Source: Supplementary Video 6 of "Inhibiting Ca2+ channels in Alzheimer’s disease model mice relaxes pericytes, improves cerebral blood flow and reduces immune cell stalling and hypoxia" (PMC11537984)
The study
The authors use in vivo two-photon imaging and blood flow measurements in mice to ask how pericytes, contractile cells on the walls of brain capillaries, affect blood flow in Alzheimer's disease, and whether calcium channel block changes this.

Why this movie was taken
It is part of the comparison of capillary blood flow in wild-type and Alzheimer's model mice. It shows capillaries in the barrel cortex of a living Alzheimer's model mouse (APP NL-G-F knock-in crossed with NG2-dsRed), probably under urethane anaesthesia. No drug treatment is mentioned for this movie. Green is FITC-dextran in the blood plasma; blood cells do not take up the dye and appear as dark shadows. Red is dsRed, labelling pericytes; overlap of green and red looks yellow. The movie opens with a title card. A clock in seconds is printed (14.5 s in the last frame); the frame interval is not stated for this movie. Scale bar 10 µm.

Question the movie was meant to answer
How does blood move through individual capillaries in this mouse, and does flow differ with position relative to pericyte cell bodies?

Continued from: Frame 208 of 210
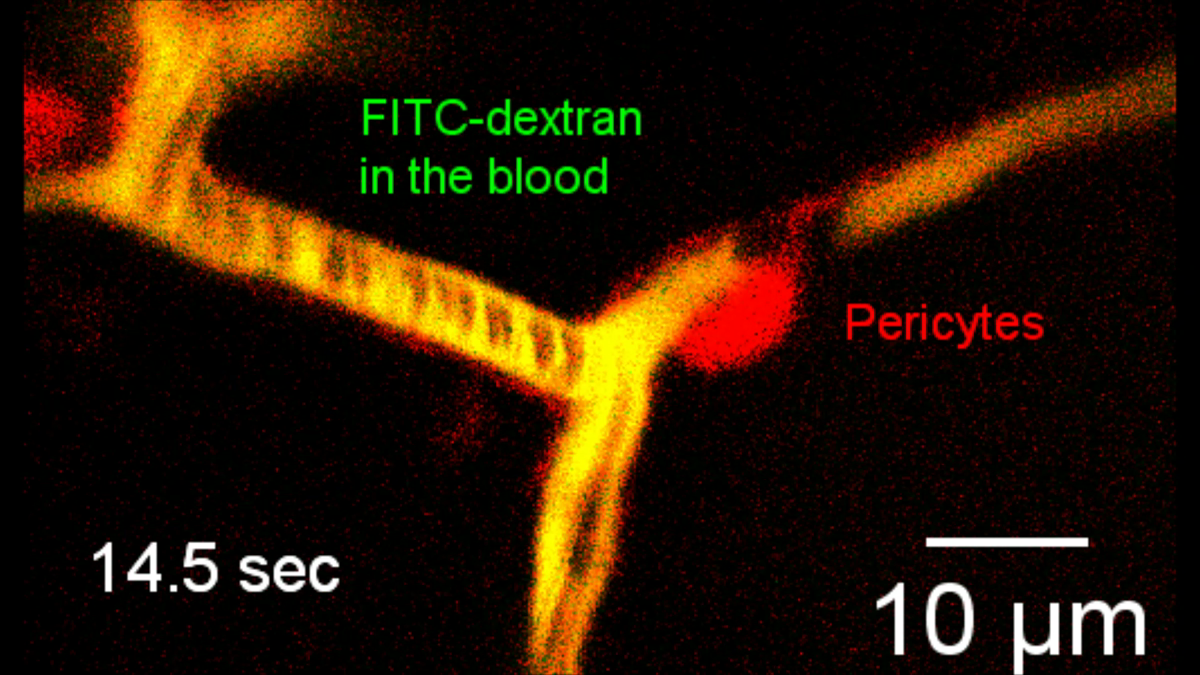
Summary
Capillaries share blood at branch points, and pericytes can restrict flow by narrowing the lumen. Any cell larger or stiffer than the remaining lumen may then lodge. In this APP NL-G-F mouse, one branch beside a dsRed-labelled pericyte soma was already blocked at 0.0 s and still blocked at 14.5 s. The FITC-dextran column stayed broken over about 6–7 µm, with no red-cell shadows on either side. The other two limbs of the junction stayed perfused: their shadows changed between time points, thinned in one limb at 12.0–12.5 s, returned at 13.0 s, vanished from about 20 µm of it at 13.5 s and crowded it again at 14.5 s. General loss of driving pressure is therefore unlikely. The pericyte neither visibly tightened nor relaxed, so the movie shows a maintained block but not its onset. Sustained contraction, a lodged cell or both would fit. The plasma-filled stub probably kept its dye through mixing at the junction, or slight seepage past the plug.

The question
The movie answers partly. Blood moves unevenly as single or grouped cells through the open limbs, while a neighbouring branch carries no visible cells; frames 91, 119, 147, 175 and 208 show this contrast. The block lies beside a pericyte soma, at the end of it farther from the junction, so its position agrees with the authors' idea. One chosen block cannot show that flow generally depends on distance from somata, nor that amyloid causes it, because no wild-type vessel appears here. Scans at 0.5 s intervals are too slow to give velocity or direction. The lumen within the gap is unseen, so narrowing there was not measured.

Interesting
A second dsRed-labelled body, only partly in view, lies beside the junction at the other end of the open limb, where flow continues (frames 119–208). If it is a pericyte soma, nearness alone does not block a vessel, and tone may differ between cells. Confidence is moderate; a z-stack with calcium imaging and lumen diameter would test it.

In the third limb, a dim patch stays in the same place at almost every time point, even when few red-cell shadows surround it, while streaks pass alongside. An adherent cell or a bulging endothelial nucleus that does not stop flow could explain it, as could a local dip of the vessel out of focus. Confidence is moderate that the patch is fixed and low for its identity; labelled leukocytes and a z-stack would separate these.

The long cell-free stretch at 13.5 s (frame 202), ending at a dark band, resembles the plasma cleared ahead of labelled neutrophils in the authors' companion movie. The blocking gap itself is shorter than those neutrophils, which stretch to about 9–17 µm, so a red cell, a smaller white cell or a closed lumen is as plausible. Confidence is low; a neutrophil label here would test both.

The plasma beyond the block is dimmer than in the open limbs but does not fade over 14.5 s. Depth or a thinner lumen could explain the dimness, and slow exchange could maintain the dye. Confidence is low; bleaching the dye there and timing its recovery would measure seepage.

